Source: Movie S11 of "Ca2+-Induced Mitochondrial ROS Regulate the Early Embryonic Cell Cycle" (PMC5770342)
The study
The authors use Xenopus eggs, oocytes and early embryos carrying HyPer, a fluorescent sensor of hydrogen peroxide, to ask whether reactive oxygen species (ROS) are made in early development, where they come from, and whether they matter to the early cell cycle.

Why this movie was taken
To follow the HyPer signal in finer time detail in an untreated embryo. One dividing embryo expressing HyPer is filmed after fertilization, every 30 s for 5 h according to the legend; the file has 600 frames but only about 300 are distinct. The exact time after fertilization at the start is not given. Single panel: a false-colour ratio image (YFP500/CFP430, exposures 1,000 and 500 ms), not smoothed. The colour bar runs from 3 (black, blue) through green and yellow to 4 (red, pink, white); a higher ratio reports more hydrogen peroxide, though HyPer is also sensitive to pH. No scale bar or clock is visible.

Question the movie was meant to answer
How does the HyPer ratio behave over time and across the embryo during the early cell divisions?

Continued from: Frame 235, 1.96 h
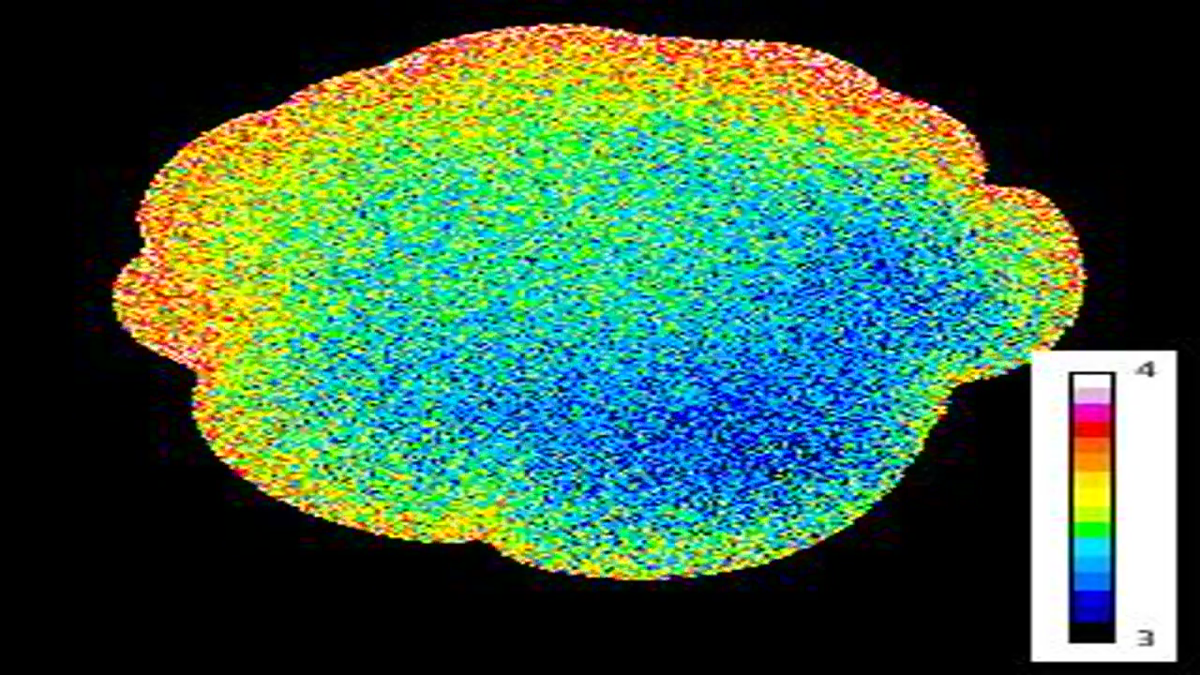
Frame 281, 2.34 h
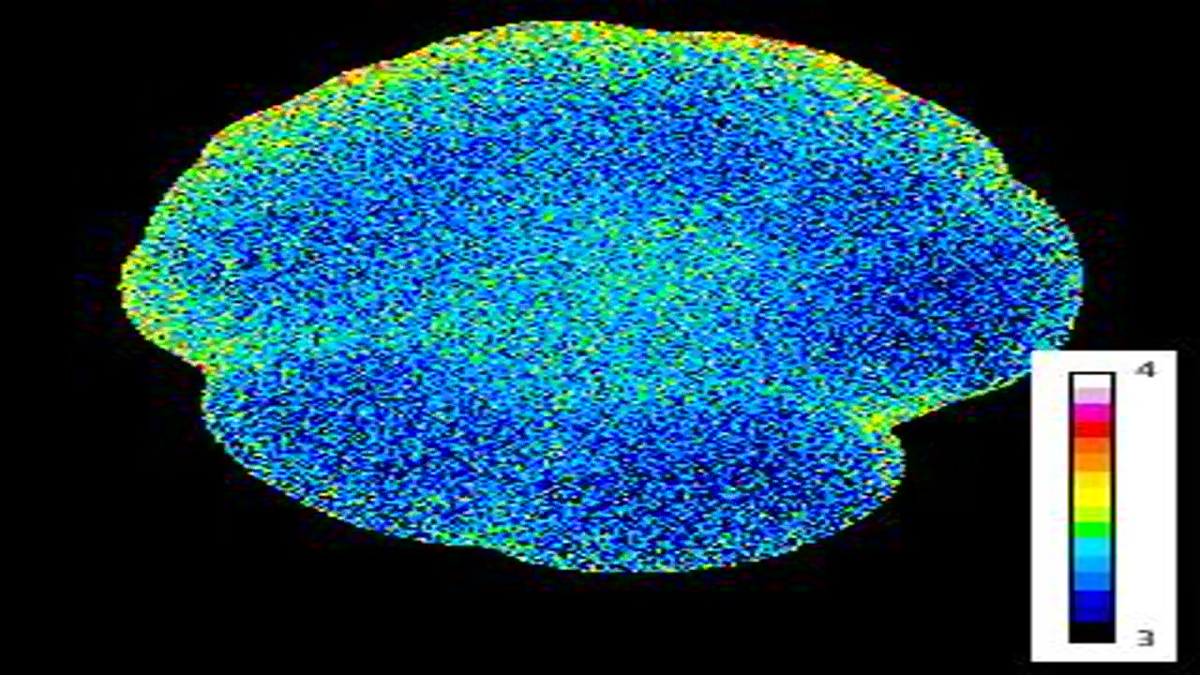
The embryo completes its fourth HyPer cycle, still on a roughly 30-minute rhythm. Its late vegetal region catches up by about 2.12 h, when most cytoplasm reads about 3.5. The embryo holds this plateau for only a few minutes, then falls mainly between 2.15 and 2.27 h and ends near 3.2. The animal side falls first, and its rim is already lifting by 2.34 h, probably as it approaches mitotic exit again.

The fall now resolves into separate low patches within the outer blastomeres, with higher bands between them at 2.27 h. Each cell's cytoplasm probably runs its own Cdk1-timed cycle in near synchrony, while membrane-rich boundaries retain some signal, from local peroxide or optical path effects. The vegetal furrow deepens by 2.08 h during recovery and stays high longest, but it too fades by 2.34 h.

The flank blastomere bulges less from 2.15 h, probably as cortical tension relaxes and neighbours adhere. The late vegetal blastomere again peaks slightly below the animal-side cells, about 3.44 against 3.50, so its weaker rise recurs; yolk or a shorter high phase could limit it.

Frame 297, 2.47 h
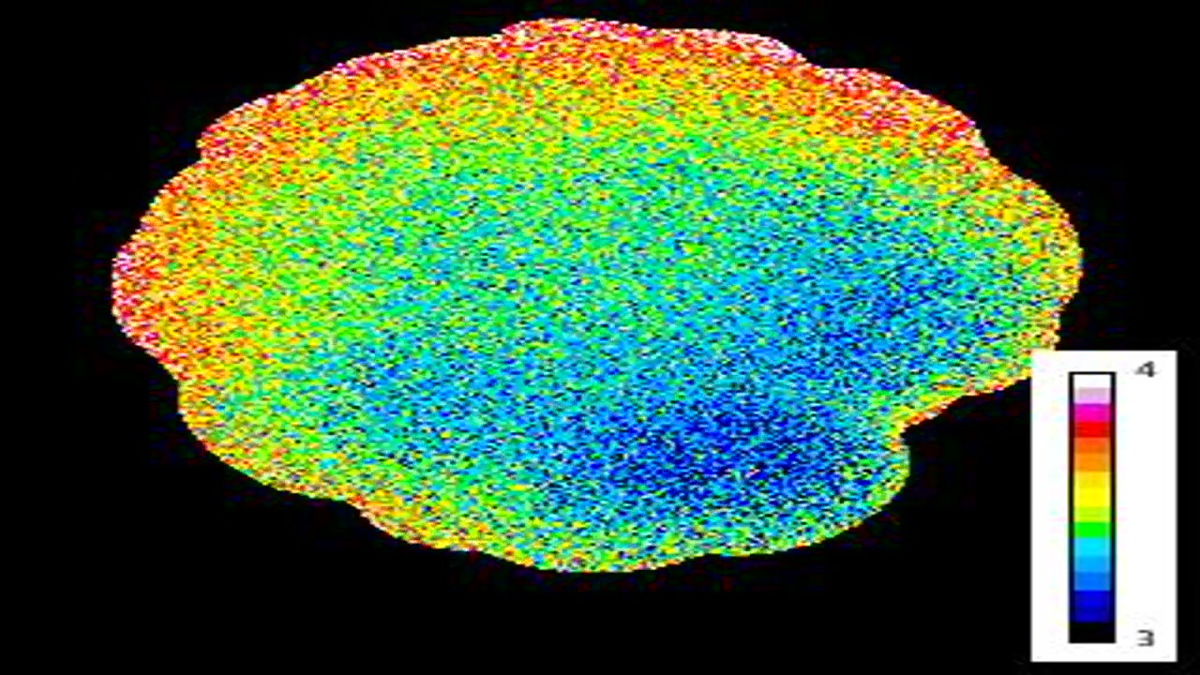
The embryo begins its fifth HyPer recovery, about 31 minutes after the fourth, as its blastomeres cleave again. Opposite regions are briefly out of step: the animal-side cells rise from 2.37 h, while the vegetal blastomere beside the deep furrow keeps falling to about 3.1 until roughly 2.41 h. By 2.47 h the animal-side margin reads about 3.7–3.8, and the remaining low zone has contracted into that vegetal blastomere.

New notches cut the animal-side margin into smaller lobes from about 2.36 h, as the ratio rises there; the later flank becomes scalloped by 2.45–2.47 h. Across one older furrow, the animal-side cell leads and its neighbour catches up within minutes. The wave therefore probably reflects staggered clocks in separate cells, rather than peroxide diffusing between them. In other work, mitotic waves in *Xenopus* run from animal to vegetal cells and appear to come from cell-autonomous clocks (PMC10978805).

The centre changes little while the animal side overtakes it, so its earlier higher signal may partly reflect a smaller swing there. Peroxide and pH remain unseparated.

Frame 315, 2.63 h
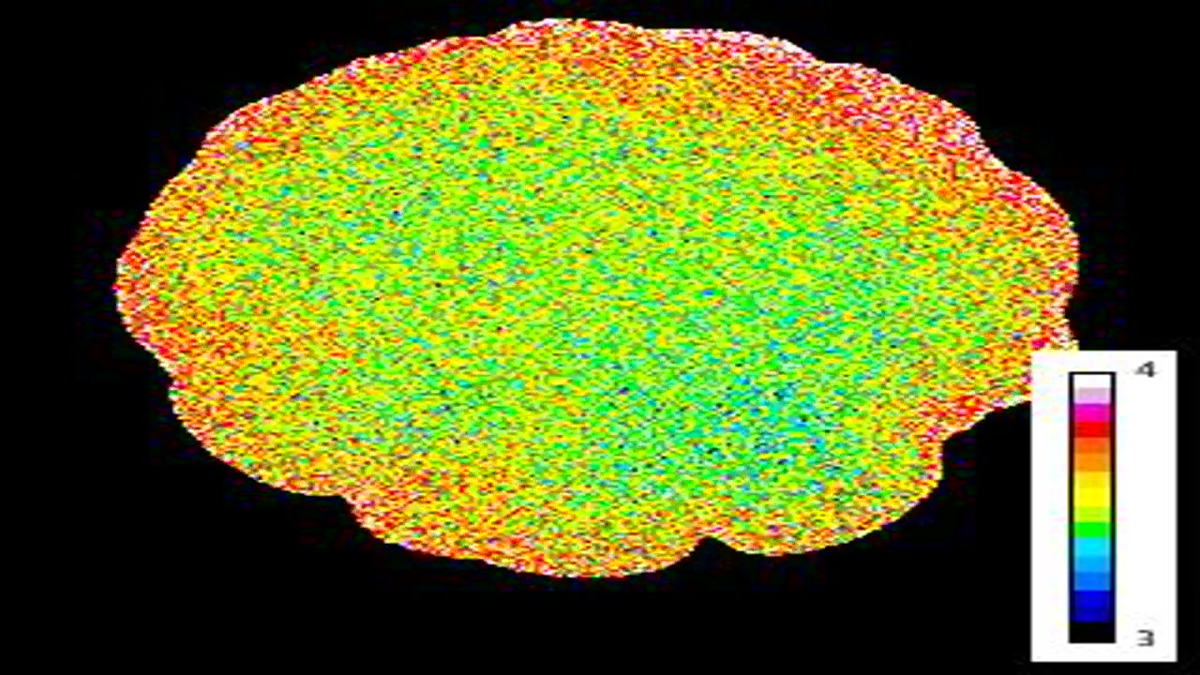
The embryo completes its fifth HyPer recovery as its slowest vegetal blastomere both recovers and divides, so the last region to rise is also the last seen to cleave. That blastomere climbs from about 3.2 to 3.4–3.5, mostly between 2.50 and 2.60 h. A new furrow, barely a dent at 2.47 h, is clear in its margin by 2.53 h and deepens through 2.63 h. It begins about six minutes after the animal-side notches, supporting cell-by-cell timing of mitotic exit.

The blastomere's own rim reached its HyPer low near 2.38 h, about five minutes before the dent. The furrow then forms while the rim is rising but the cytoplasm inward of it is still near 3.2–3.3, so high HyPer across the cell is not needed to start cleavage. Cdk1 inactivation may reach the outer part of this cell first, or the inward zone may simply lie nearer the yolky vegetal pole, where timing is late; edge optics could exaggerate the gap.

The animal-side lobes flatten and the older vegetal notch opens, probably as tension relaxes and cells adhere. The animal-side cytoplasm slips slightly by 2.63 h, perhaps starting the next fall, though the change is still small.

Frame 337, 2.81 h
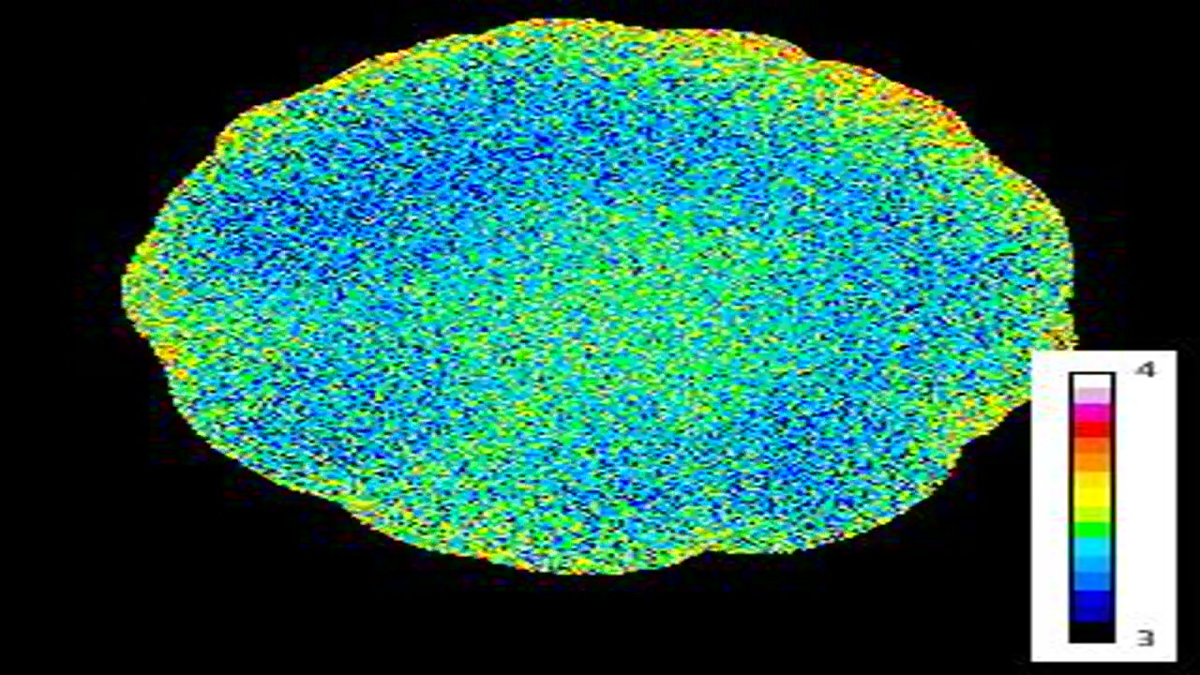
The embryo enters its sixth HyPer fall and nears another low about half an hour after the previous one, so the division-paced rhythm persists as the blastomeres get smaller. The slight animal-side slip at 2.63 h was its start: animal-side cytoplasm drops slowly until about 2.70 h, then faster through 2.78 h, ending near 3.2 and still declining slowly. The low state spreads through the flanks while the centre stays near 3.4.

The slow vegetal blastomere fills in only by about 2.65 h before falling again, becoming a second low patch by 2.78 h. It recovered late but falls only shortly after the animal-side cells, so its high phase is short. Its delay probably lies more in mitotic exit than in the next descent, although yolk could blunt its signal.

The embryo's older notches, including the deep vegetal ones, become shallower as HyPer falls, probably through relaxation and adhesion between divisions. A slight animal-side dent at 2.81 h may be the next furrow, but the interior has not begun to recover.

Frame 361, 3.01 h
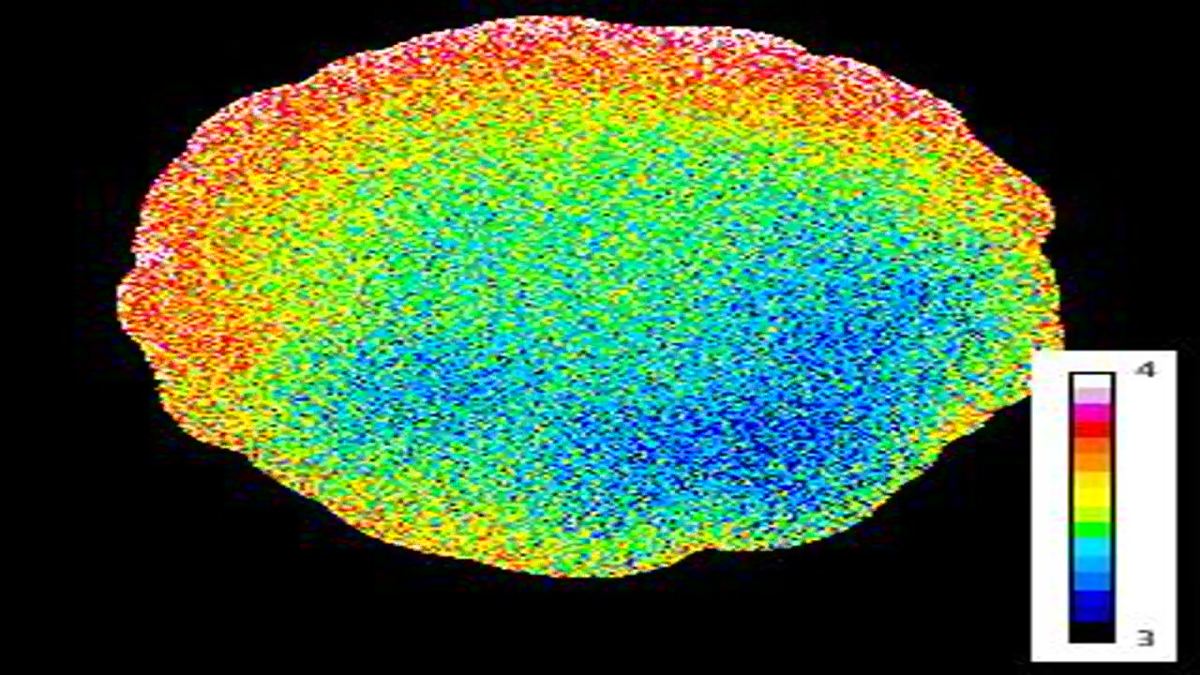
The embryo begins its sixth HyPer recovery about 32 minutes after the fifth, and individual blastomeres now show their own timing more clearly. Animal-side cytoplasm falls until about 2.84 h, and vegetal cytoplasm until about 2.91 h, when it nears 3.1 as the animal rim is already rising.

One small flank blastomere leads, reaching about 3.5 by 2.88 h while its vegetal neighbour stays near 3.2 across a sharp boundary. The neighbour's margin catches up by 3.01 h. A freely diffusing signal should blur that step, so each cell probably leaves mitosis on its own clock, with its peroxide or pH change largely held inside its membranes.

The animal-side cells rise fastest from 2.91 to 2.98 h, their rim reaching about 3.8. Notches sharpen around the leading blastomere by 2.91 h and on the opposite flank by about 2.95 h, again linking recovery to cleavage. The slow vegetal region remains lowest, near 3.2–3.3.

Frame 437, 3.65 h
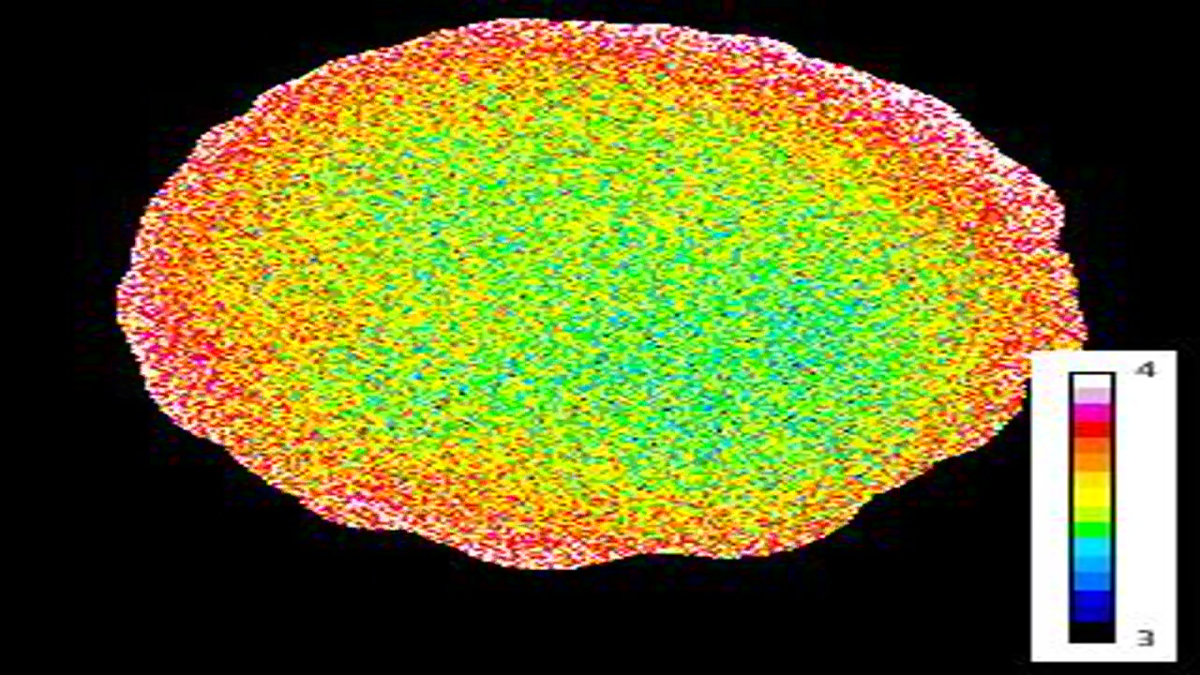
The embryo completes its sixth HyPer recovery, then runs a seventh fall and most of a seventh recovery, so the rhythm persists with a swing close to earlier ones. Most cytoplasm reaches about 3.5 by 3.12 h, sinks to about 3.2–3.3 around 3.44 h, and returns to about 3.5 by 3.65 h. Matching recovery stages at 3.01 and 3.54 h lie about 32 minutes apart.

Animal-side cytoplasm is already falling at 3.22 h while late vegetal cytoplasm is still filling in. By 3.44 h the animal rim rises as vegetal cells near their low, so the regional phase lag survives many divisions.

The small flank region that led last cycle leads again from about 3.37 h, suggesting that daughter cells inherit their clock phase. Another vegetal-side lobe rises by 3.54 h as its margin notches, and the notch deepens by 3.65 h, again pairing local recovery with cleavage. The rim falls only to about 3.5 this time, against 3.35–3.40 in the three preceding lows. This higher rim may reflect smaller, membrane-rich outer cells making more peroxide, but pH or edge optics could contribute.

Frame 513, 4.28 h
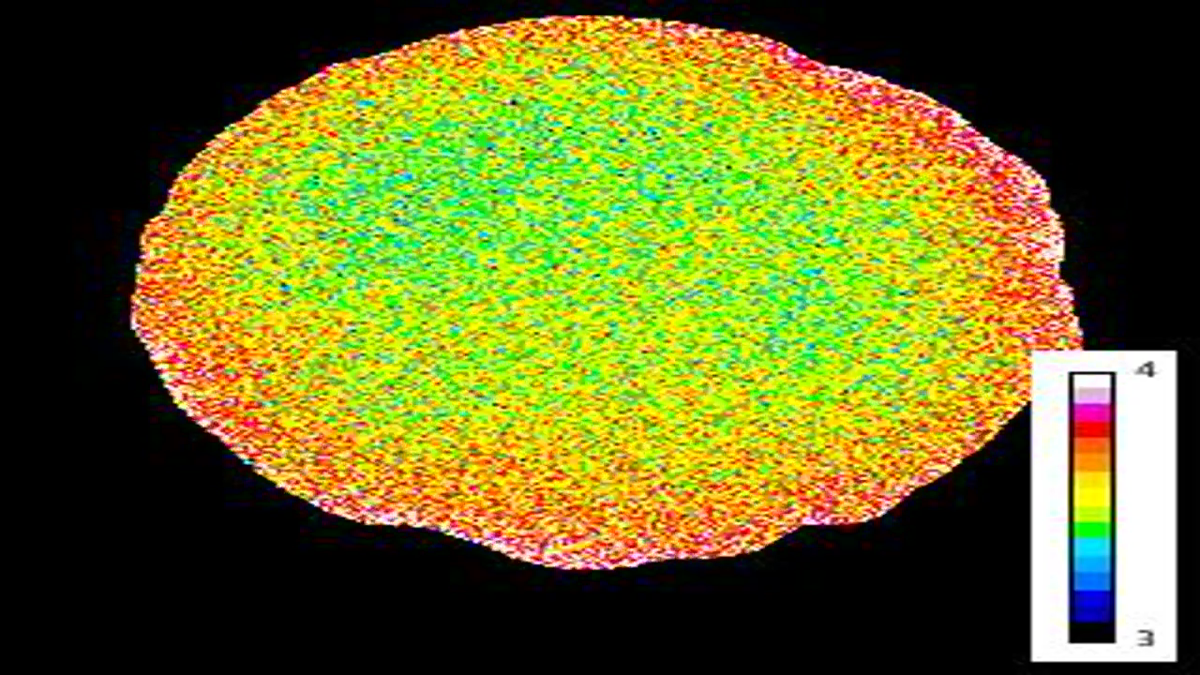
The embryo runs an eighth HyPer fall and recovery, now with a smaller swing when averaged over its surface, so its many smaller blastomeres are only loosely coordinated. The mean interior swings by about 0.18 instead of 0.23, mainly because it falls less far, to about 3.34. Single regions still swing by about 0.25, with the animal side reaching about 3.3, so widening phase differences probably account for much of the loss. Matching recovery stages at 3.65 and 4.17 h lie about 31 minutes apart.

Animal-side cytoplasm begins falling by 3.75 h, while the vegetal side is still high, and is lowest around 3.90 h. Its rim is already rising then. The vegetal side bottoms only around 4.02 h, about eight minutes later, compared with about five minutes in most earlier cycles. That late zone fills over the next quarter of an hour, and by 4.28 h vegetal cytoplasm is near its peak as the animal side slips into a ninth fall. This handover looks like a phase wave passing through separate cell clocks, with no peroxide needing to travel between cells.

The margin becomes more scalloped as the rim recovers at 3.96–4.07 h, then smooths by 4.28 h, probably as dividing cells round up and then adhere. The flank region that led in earlier cycles leads again around 3.90 h, which fits inherited phase. Peroxide and pH remain unseparated.

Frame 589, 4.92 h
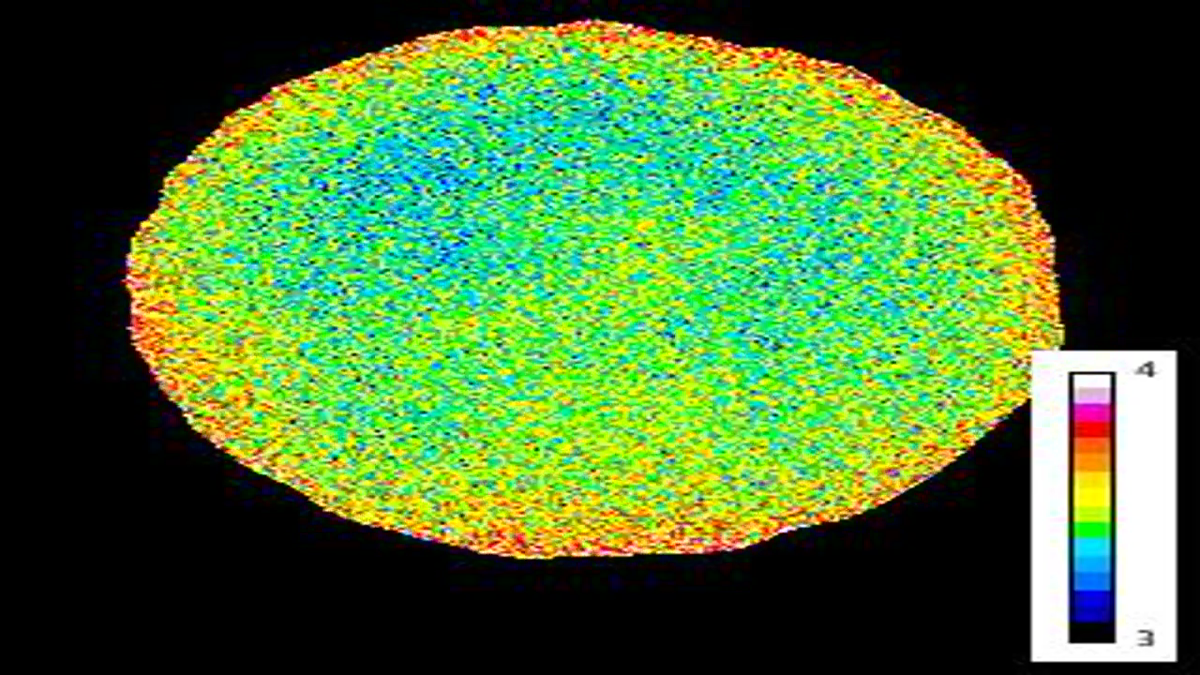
The embryo completes its ninth HyPer fall and recovery and begins a tenth fall, but the oscillation is now shallower and slightly slower. The animal-side lows at 3.90 and about 4.47 h lie about 34 minutes apart, against 29–31 minutes in the first cycles. In other work, *Xenopus* cycles lengthen clearly around the mid-blastula transition, after about twelve divisions; this gradual slowing comes before that count.

Animal-side cytoplasm bottoms near 3.3 at about 4.47 h, as its rim is already rising. The low zone then shifts into the flank and vegetal interior by 4.60–4.71 h and largely fills by 4.81 h, by which time animal-side cytoplasm is about to fall again. The mean interior moves only between about 3.37 and 3.46, half its earlier swing or less, while single regions swing by about 0.14 at most. Drifting cell clocks probably average out part of the signal, since the low zone breaks into patches, but smaller cells may be merged by the optics and each cell's own swing may also be shrinking.

The high rim broadens inward during recovery, then narrows by 4.92 h, so outer cells cycle too and a fixed edge effect cannot explain it all. Cdk1-timed mitochondrial peroxide or pH remain candidates; HyPer cannot choose between them.

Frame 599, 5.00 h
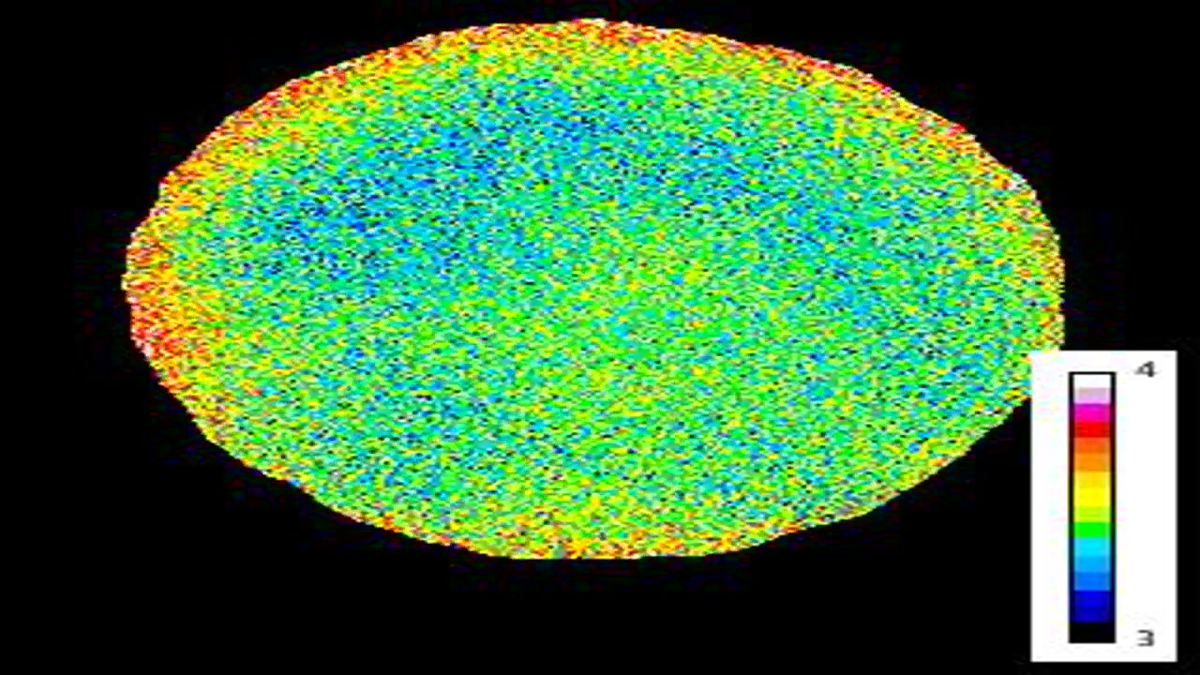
The embryo is at or near the animal-side low of its tenth fall, just over half an hour after the previous one, so the division-paced cycle is still running when filming ends. Animal-side cytoplasm settles near 3.3–3.4 while its rim has begun to rise, along that margin and one flank. Vegetal cytoplasm slips only slightly, to just above 3.4, as its own rim drops to about 3.5. These opposite changes again fit cell clocks staggered from animal to vegetal, with outer cells probably nearing mitotic exit first. No new furrow stands out, perhaps because the cells are now too small to notch the margin clearly.

Across about ten lows, HyPer therefore oscillates with the cleavage cycle, but not unchanged: after the third hour the lows climb from about 3.2–3.3 to nearly 3.4 while the peaks stay near 3.5. Loss of synchrony among small cells could produce that, and so could a slowly more oxidised or alkaline cytoplasm. Cdk1-timed changes in mitochondrial peroxide could drive the cycle, but a pH-matched control sensor would be needed to exclude pH, and blocking the cycle or ROS production to establish which drives which.

